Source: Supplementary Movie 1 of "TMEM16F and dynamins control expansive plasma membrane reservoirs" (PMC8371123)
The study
The authors use membrane capacitance recordings and live fluorescence imaging in several cultured cell lines to ask how cytoplasmic calcium, movement of phospholipids between the two membrane layers, and dynamins relate to plasma membrane area.

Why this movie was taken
It follows a field of Jurkat T cells (human T-cell line; no genetic change is stated) during exposure to a calcium ionophore, 5 µM ionomycin, for 400 s at 37 °C. Confocal imaging, 40x objective, no patch pipette described. Left panel: Fluo4-AM (green), loaded beforehand, reports cytoplasmic calcium. Middle panel: rhodamine-polylysine K7r (red), a dye in the bath that binds within seconds to phosphatidylserine exposed on the outside of cells. Right panel: the two colours overlaid. Scale bar 10 µm. The last frame is stamped 500 sec and "Ionomycin"; the time of the first frame and the frame interval are not known for certain.

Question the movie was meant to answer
Do cytoplasmic calcium, K7r labelling and the shape or surface of the cells change during ionomycin exposure, and if so when and where?

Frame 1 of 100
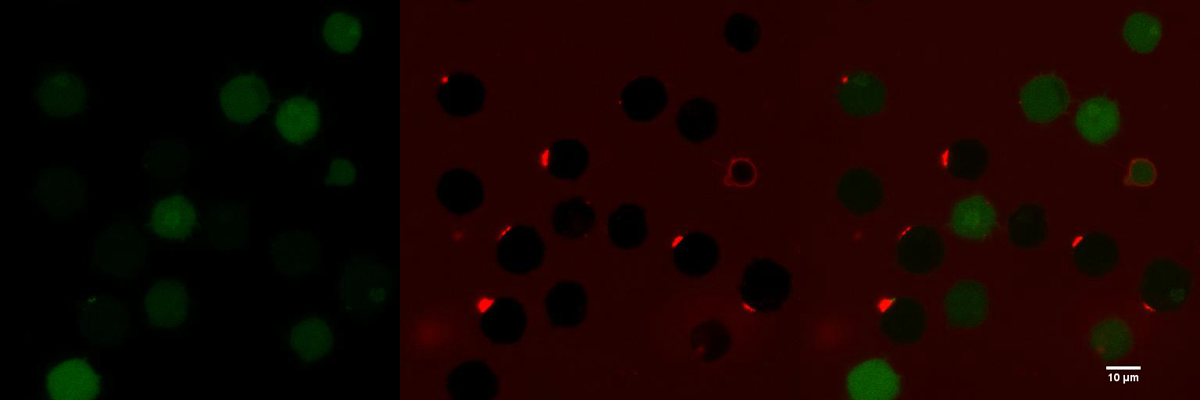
These Jurkat T cells appear to be at rest, with phosphatidylserine (PS) still kept largely on the inner leaflet of the plasma membrane. Flippases normally maintain that asymmetry using ATP, while pumps hold cytoplasmic calcium near 100 nM. The scramblase TMEM16F stays mostly closed until calcium rises, then lets lipids move between leaflets. Ionomycin will force calcium in, testing whether PS exposure and changes in the cell surface follow.

No ionomycin label is visible, so this is probably the baseline. Fluo4 is dim to moderate and varies between cells; because it is a single-wavelength dye, uneven loading could explain this as well as differences in calcium. Most cells are round, some with fine surface projections, probably microvilli or filopodia. They exclude K7r and stand as dark discs against the dye in the bath, so their membranes are intact and most of their surface exposes little PS.

Several cells carry a compact K7r patch on one side. These could be local PS exposure, a shed membrane cluster or attached anionic debris; one frame cannot decide. One small, irregular cell is labelled around its whole rim yet retains Fluo4, so it has probably lost lipid asymmetry already, perhaps through early apoptosis.

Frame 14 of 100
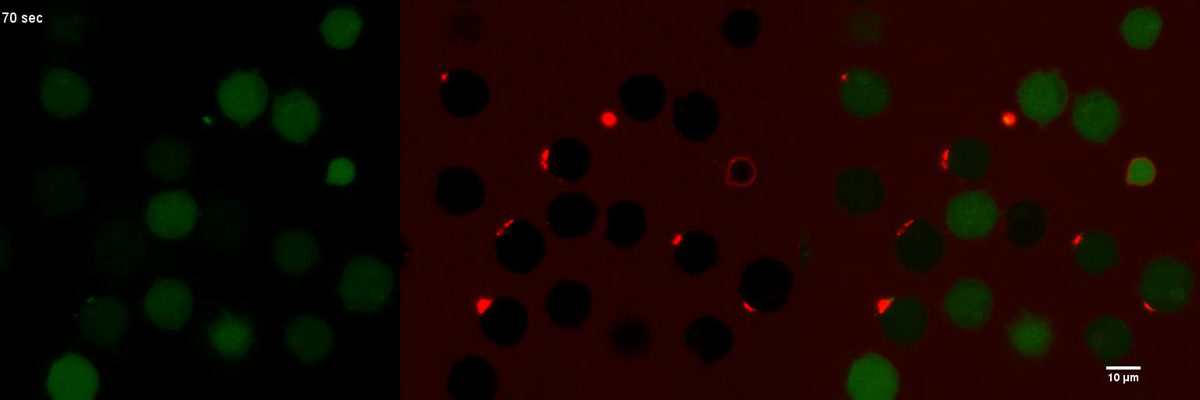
The cells are still holding their PS asymmetry: the rims of nearly all of them stay unlabelled and their interiors exclude K7r at 70 s. No ionomycin label has appeared, so this is still baseline.

Fluo4 rises gradually, about two- to fourfold, in four initially dim cells and in the small PS-positive cell, without K7r spreading over their surfaces, while most of the brightest cells stay level or dim slightly. A modest calcium drift in these particular cells or continued dye de-esterification at 37 °C could explain this, although settling cells also change which slice is imaged. If calcium is rising, it has not triggered widespread scrambling.

The K7r patches keep their places, and some resolve into rows of puncta lying just outside the cell body. Freely diffusing PS would spread within this time, so these are probably clustered protrusions, vesicles or adherent membrane. A K7r-bright particle with faint Fluo4 drifts between cells, probably a fragment from a dead cell.

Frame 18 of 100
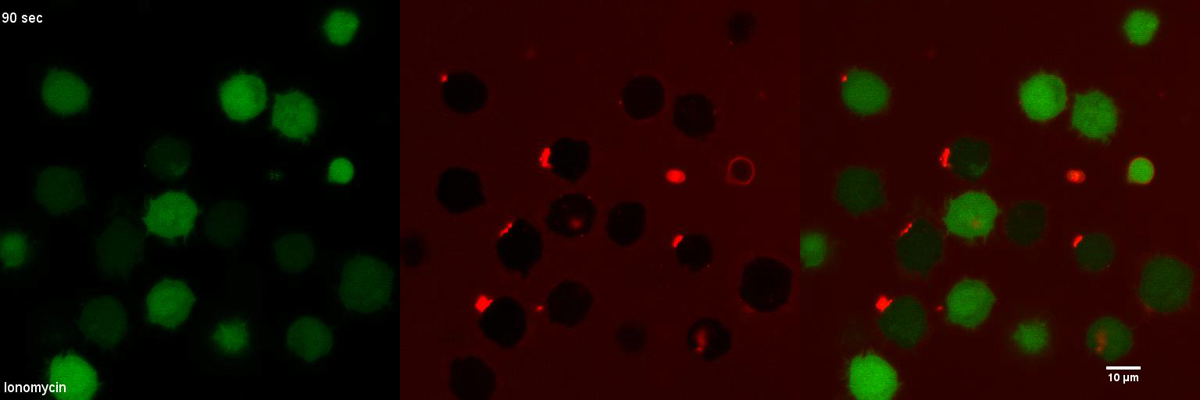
Ionomycin is now acting: it ferries calcium across membranes, and the cells' pumps are probably starting to lose ground. The label appears at about 75 s. Fluo4 rises over the following 15 s, most steeply between 80 and 90 s, and roughly doubles or triples from its 70 s level in most cells, dim and bright alike. Much of the spread in brightness is therefore probably uneven dye loading. The exceptions are the four dim cells whose Fluo4 had already drifted up most before the drug; they gain only about 20–60%, as if their calcium, or their dye, had less room left to rise.

Scrambling has not followed yet. Nearly all rims remain free of continuous K7r, consistent with the delayed TMEM16F activation known from other work. K7r patches appear within the outlines of two cells and one peripheral patch fades, but rims stay dark, bath and cell interiors brighten together for about 15 s, and one of the internal patches was faintly present at the start. A focus shift on drug addition, bringing surface clusters above or below the former plane into view, explains this better than dye entry.

Several cells look more angular and bear fine spikes by 80 s. Calcium-driven cortical remodelling is possible, but the same focus shift could expose existing protrusions.

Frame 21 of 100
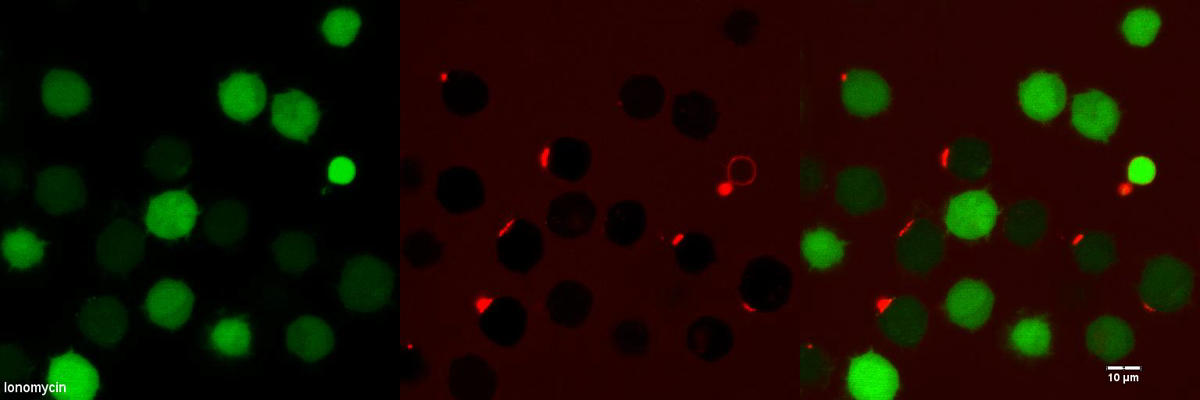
The small, already PS-positive cell is now losing calcium control fastest: its Fluo4 climbs about 1.7-fold between 90 and 100 s and sits at the display ceiling by 105 s. As it does so the cell loses its pointed corner and rounds into a sphere, as if its cortex were giving way or it were swelling. A weakened cell with little ATP for its calcium pumps would be expected to give way first, though this is a guess. Its K7r rim barely brightens along with calcium, perhaps because its PS was already largely exposed. The K7r-bright fragment reaches this cell by drifting through the bath, so the cell did not shed it.

Other cells diverge: the Fluo4-bright ones gain a further 15–50% between 90 and 105 s, while several dim ones have almost levelled off. Their rims all stay free of continuous K7r about 30 s into ionomycin. Calcium has therefore not yet activated scrambling widely, or has not stayed high for long enough.

The K7r patches inside two cell outlines fade, while the peripheral patch that the large dim cell carried before the drug returns to its edge. This reversal fits a focus shift and recovery better than local PS exposure or dye uptake.

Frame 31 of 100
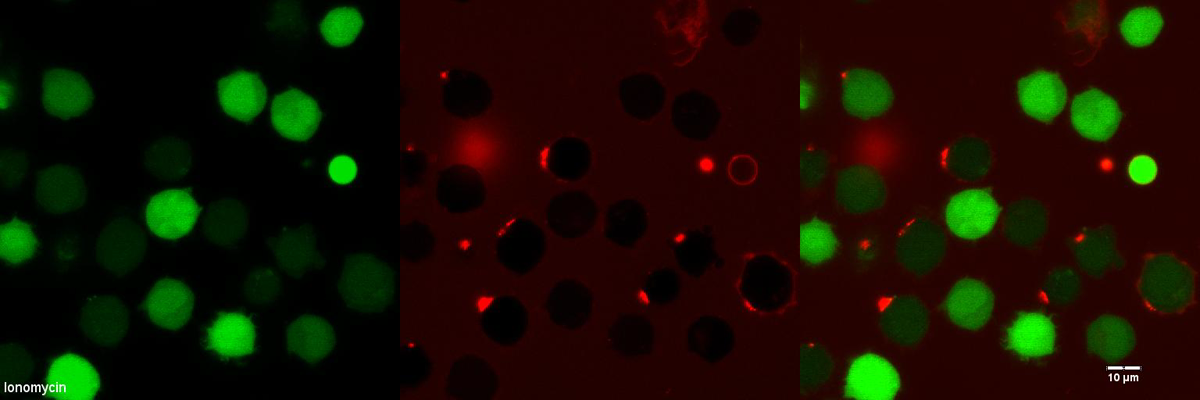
One large Jurkat cell is now probably exposing PS over much of its surface, the first previously unlabelled cell to do so. K7r begins to spread around it at about 135 s, 60 s after the ionomycin label and about 45 s after the steepest Fluo4 rise, and forms a nearly complete beaded ring by 145 s that persists at 155 s. The delay fits the 45 s reported for ionomycin-treated Jurkat cells (PMC6345885) and late opening of TMEM16F, with the beads perhaps being labelled protrusions or budding membrane. Its interior still excludes K7r, so the membrane has not ruptured. The compact patch at its edge predates the drug, so it is not early drug-induced exposure.

Its Fluo4 stays dim, while much brighter cells remain unlabelled. Fluo4 brightness therefore does not predict scrambling between cells, probably because of uneven dye loading and differing TMEM16F activity or calcium thresholds.

One dim cell starts to bleb. It pushes out blunt lobes from about 110 s, and by 140–155 s these are rounded, Fluo4-containing and free of K7r, while its rim is still unlabelled. The membrane probably lifts off a weakened cortex here, before any widespread PS exposure. Ragged K7r-positive material drifts through, probably remains of dead cells.

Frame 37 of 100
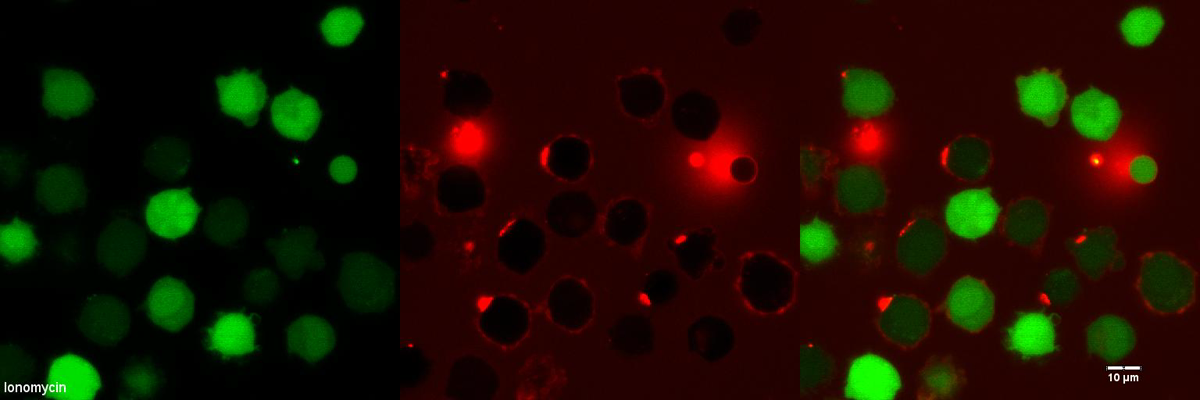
Scrambling is now spreading through the population, cell by cell. At least five more Jurkat cells gain beaded K7r rims between about 160 and 185 s, some 85 to 110 s after the ionomycin label appeared, while several neighbours stay unlabelled. Their interiors still exclude K7r, so this is surface PS exposure, not dye entry through ruptured membrane. Fluo4 hardly changes in these cells, so sustained calcium probably opens TMEM16F after a delay that differs between cells. One bright Fluo4 cell is among them, so dim cells are not the only responders.

That bright cell also puts out blunt, Fluo4-containing protrusions just before and as its rim labels, and a dim cell at the field edge becomes ringed with K7r-lined loops. Both suggest membrane is bulging outward, though budding is not resolved.

The small PS-positive cell appears to burst. Between 180 and 185 s its Fluo4 falls from the display ceiling to about half of that, and in the same frame a diffuse K7r-bright cloud, brightest against one side of the cell, fills the bath beside it. The cell has probably torn open there and released anionic contents such as RNA or protein that bind K7r. A K7r-loaded body passing out of focus is the alternative, but none was near it 5 s earlier.

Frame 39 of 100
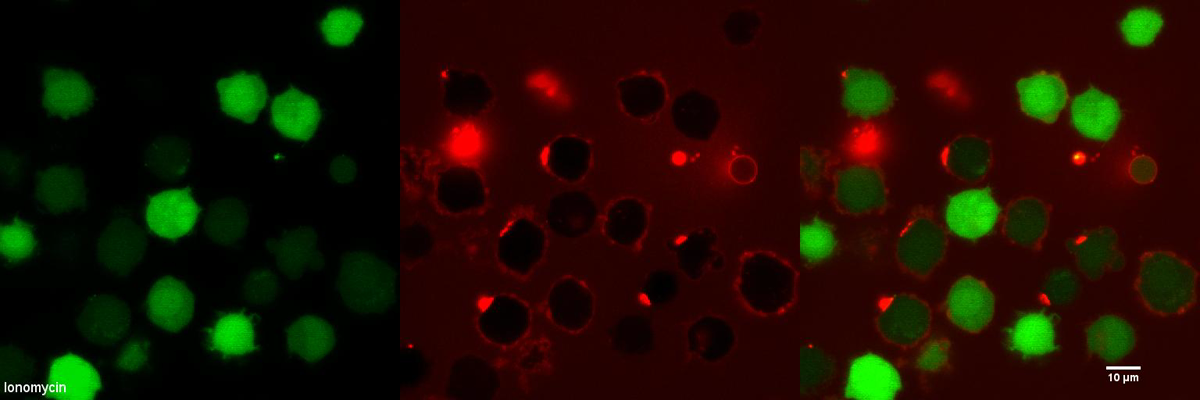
The small, already PS-positive cell is now losing its membrane barrier. Its Fluo4 keeps falling, to about a quarter of the 185 s level by 195 s, while the K7r-bright cloud fades in place, still strongest against the same side of the cell, as contents escaping through a tear and diffusing away would. K7r comes in as Fluo4 goes out: the interior passes the bath level by 195 s. Calcium pumping alone would not let K7r in. Fluo4 probably leaked out faster because it is the smaller molecule, with K7r following. The rim is also brighter than before the loss, perhaps because K7r can now reach PS on the inner leaflet, though glow from the cloud contributes.

The larger Jurkat cells show the contrast: their K7r stays in beaded rims around dark interiors and their Fluo4 is retained, so scrambling exposes PS without lysis. The wave also advances within these 10 s. The cell that carries an elongated K7r patch goes from a few labelled spots to a fringe of beads around nearly its whole outline, and a dim neighbour closes its ring. Several others, including the bright central cell, still lack continuous rims about two minutes into ionomycin.

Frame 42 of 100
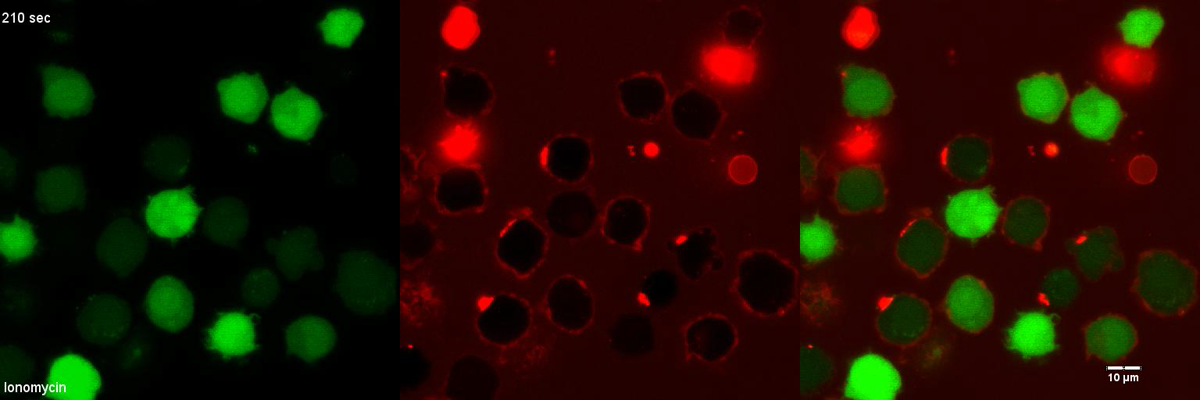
The small, already PS-positive cell completes its loss of barrier function. Its Fluo4 fades almost to background by 210 s, while K7r inside nearly doubles to about three times the bath level, and the cloud beside it is almost gone. Equilibration through holes could only match the bath, so K7r is probably now binding anionic material inside, such as RNA and the cytoplasmic faces of membranes.

Two cell-sized bodies filled with K7r and lacking detectable Fluo4 drift in from outside the field. They are probably cells that died earlier, showing the endpoint of such rupture; they say nothing about ionomycin killing cells here.

Among intact cells, scrambling keeps recruiting slowly. The second of the two adjacent Fluo4-bright cells and the Fluo4-bright cell near the field corner gain faint K7r rims, and a cell lower in the field gains a more complete beaded one. All keep Fluo4 and exclude K7r. A few neighbours still lack clear rims about 135 s after the ionomycin label appeared.

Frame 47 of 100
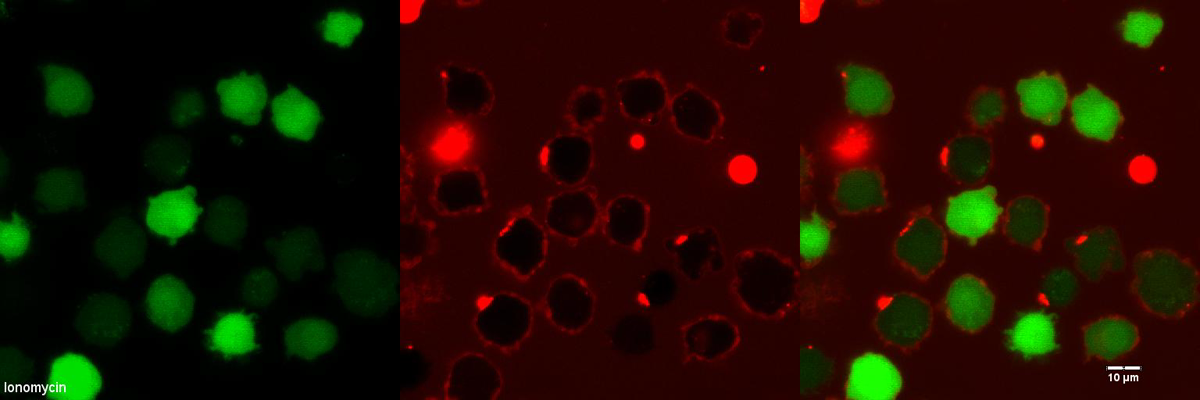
Scrambling now reaches two of the strongest Fluo4 cells that had lagged. The bright central cell had little clear rim at 210 s but carries a beaded K7r ring by 235 s, and the very bright cell at the field edge gains a more complete one. Both keep Fluo4 and dark interiors, so PS is reaching an intact surface. The central cell also extends a blunt, Fluo4-filled bulge as it labels, again linking scrambling in time with surface remodelling, though not showing which causes which. The spiky bright cell and a small dim neighbour still lack continuous rims about 160 s into ionomycin, so the delay or threshold varies widely.

The lysed cell keeps its size while its K7r climbs uniformly to the display ceiling by about 230 s, hiding its rim. That supports binding to internal anionic sites; its filling was not complete at 210 s.

A small Fluo4-positive cell with a K7r rim gradually sharpens into view, probably settling from the bath, so its PS exposure cannot be timed.

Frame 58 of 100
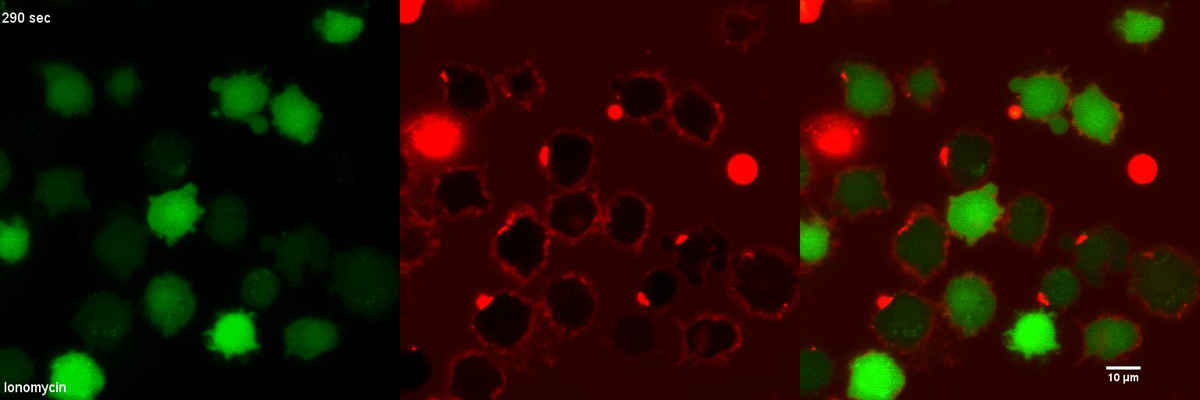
Blebbing now spreads beyond the one dim, irregular cell: the membrane probably detaches from a weakened actin cortex and is pushed out by internal pressure. The left of the two adjacent Fluo4-bright cells shows this best. It carries a few blunt projections at 235 s, swells into rounded blebs by about 250–265 s, and bears two distinct ones at 290 s. The blebs hold Fluo4 and exclude K7r, so they are sealed cytoplasmic pockets, and none visibly pinches off. The nearby K7r-bright fragment drifted in from the bath.

The dim, irregular cell becomes still more lobed with a rim only about a quarter as bright as its scrambled neighbours'. Widespread PS exposure therefore does not seem necessary for bulging. In lymphoma cells, ionomycin disrupts the actin cytoskeleton within 10 min (PMC3918691).

Many cells are also broadening: the large first responder's profile gains about 25% in area between 210 and 290 s, and several others gain 10–30%, as their Fluo4 starts to fade. Swelling that dilutes the dye could produce both, though one slice cannot show it. Scrambled rims meanwhile grow thicker and more ragged, with K7r-positive beads and loops extending outward, suggesting extra surface membrane or vesicles, though exocytosis is not resolved. The spiky bright cell shows no rim and its small dim neighbour barely a trace about 215 s into ionomycin.

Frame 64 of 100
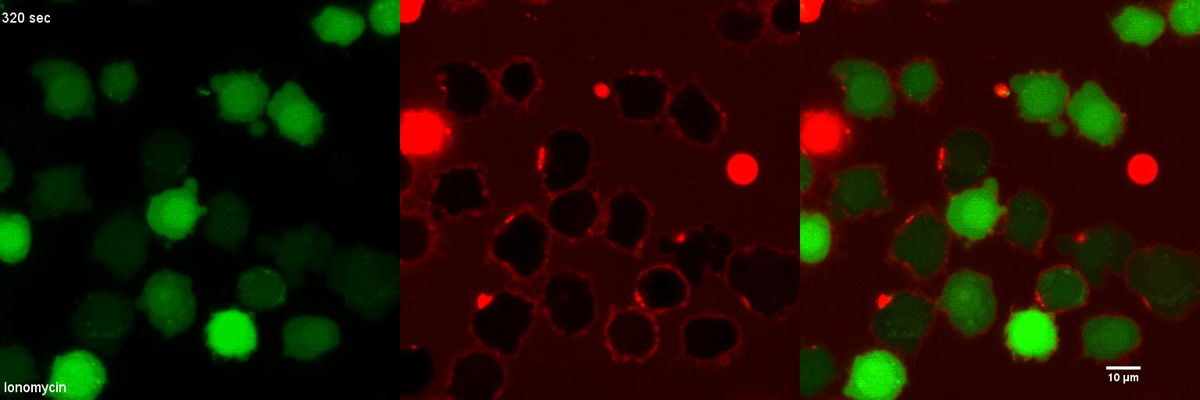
Scrambling has now reached the two conspicuous holdouts. K7r begins to rise on the small dim cell at about 290 s and on its spiky Fluo4-bright neighbour at about 295 s, and both rims are well developed by 310–320 s. That is some 215 to 220 s after the ionomycin label appeared. Both interiors stay below the bath signal, so PS is being exposed on intact membranes. The small cell's Fluo4 has climbed by about half since 235 s while most other cells fade, suggesting that calcium had been slow to build up there and then crossed the TMEM16F threshold, although it is also coming into better focus. The spiky cell was already near the display ceiling, so its delay probably lies downstream of calcium entry.

The focal plane moves at about 305 s: profiles widen together, another cell enters view and older rims thin. The onsets in the two holdouts precede this step, but part of their later brightening, the smoother look of earlier responders and the change of the spiky cell from long ragged spikes to a short, beaded, scalloped edge may be optical rather than remodelling. The dim lobed cell still blebs with only a weak rim, again separating bulging from widespread PS exposure.

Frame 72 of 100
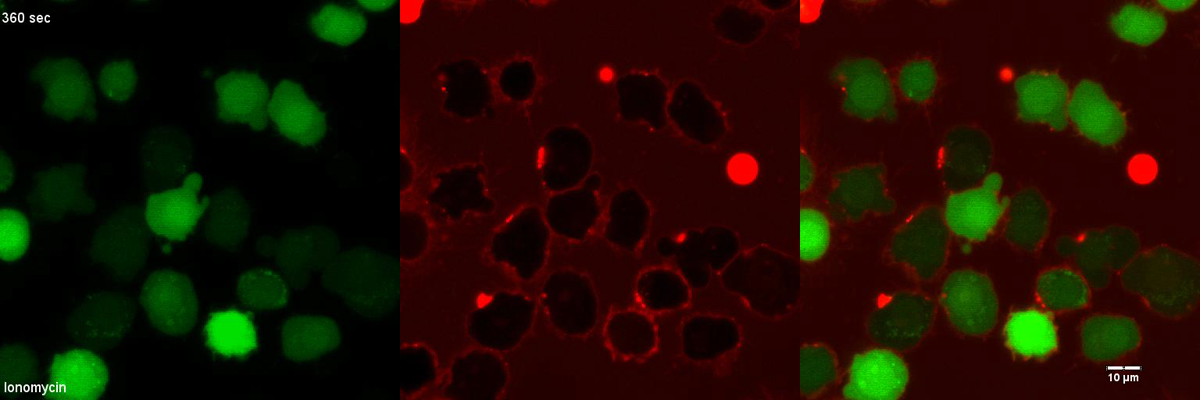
The population has settled into a sustained state: PS stays exposed, most membranes stay sealed, and cell surfaces keep remodelling. Fluo4 drifts down by only about 5–10% between 320 and 360 s and the labelled cells keep their K7r rims. Ionophore-driven calcium entry is therefore probably holding TMEM16F open, with flippases unable to restore asymmetry. Several profiles broaden by a further 5–12%.

The large first responder is no longer fully dark inside: a faint, round, nucleus-like K7r region is emerging, and another cell shows a small internal spot. Slow dye entry and binding to nucleic acid is possible, while most other interiors still exclude K7r.

Blebbing is the most dynamic process. The bright central cell's blunt bulge lengthens into a finger with a rounded tip by about 340 s, and a slimmer one grows on its flank; both hold Fluo4 and exclude K7r, so cytoplasm fills them behind an intact membrane. A protrusion on the opposite side loses its visible stalk, leaving a small Fluo4-positive body, either a shed vesicle or a bleb still joined outside the focal plane. The lower bleb on the left of the two adjacent bright cells merges back toward the body, and the dim lobed cell's blebs fuse into a broader, clear lobe, so some blebs are being reabsorbed or joined. The large K7r-filled body simply drifts out of the field.

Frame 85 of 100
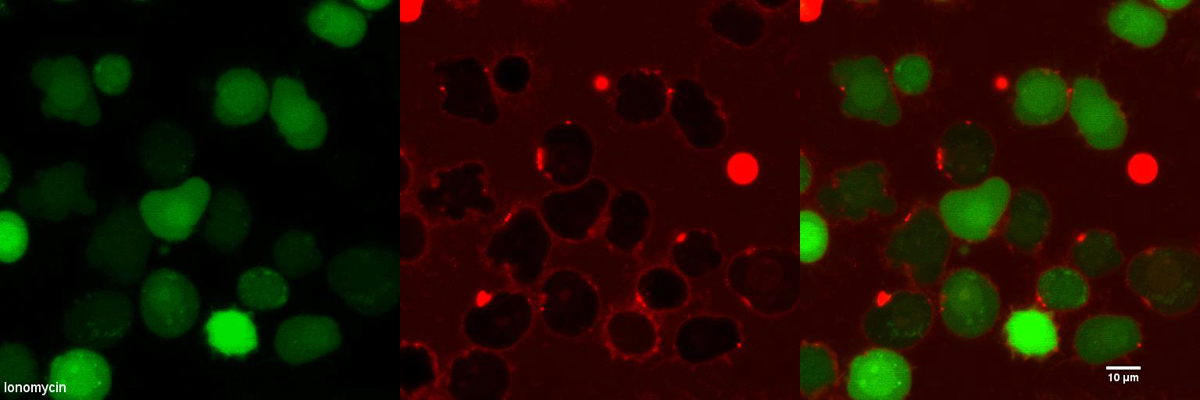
The Jurkat cells are now reorganising their surfaces from narrow protrusions into broad, smooth bulges, while PS exposure holds steady. The central bright cell keeps its necked finger until about 395 s. The neck then opens within roughly 10 to 20 s and the finger merges into the body, leaving a smooth, bean-shaped cell by 425 s. Fluo4 fills it throughout and K7r stays out, so the bleb was taken back into an intact cell rather than shed. The cortex around the neck probably gave way, letting cytoplasm flow through. The cell's larger profile could mean swelling, unfolding of membrane or just a different slice.

The dim cell that blebbed first does the opposite. It loses its side bleb by about 385 s, then between 410 and 425 s its large clear lobe collapses and its profile shrinks by about a third, leaving a compact cell. Its Fluo4 is retained, so the lobe withdrew, moved out of the plane or was shed without the body losing its dye.

The left of the two adjacent bright cells also withdraws its projection and rounds up. Another dim cell, with a full K7r rim, becomes more lobed, and the upper-left cell extends a broad lobe beside a Fluo4-bright core, probably its nucleus. Blebbing is therefore partly reversible, even with PS still exposed.

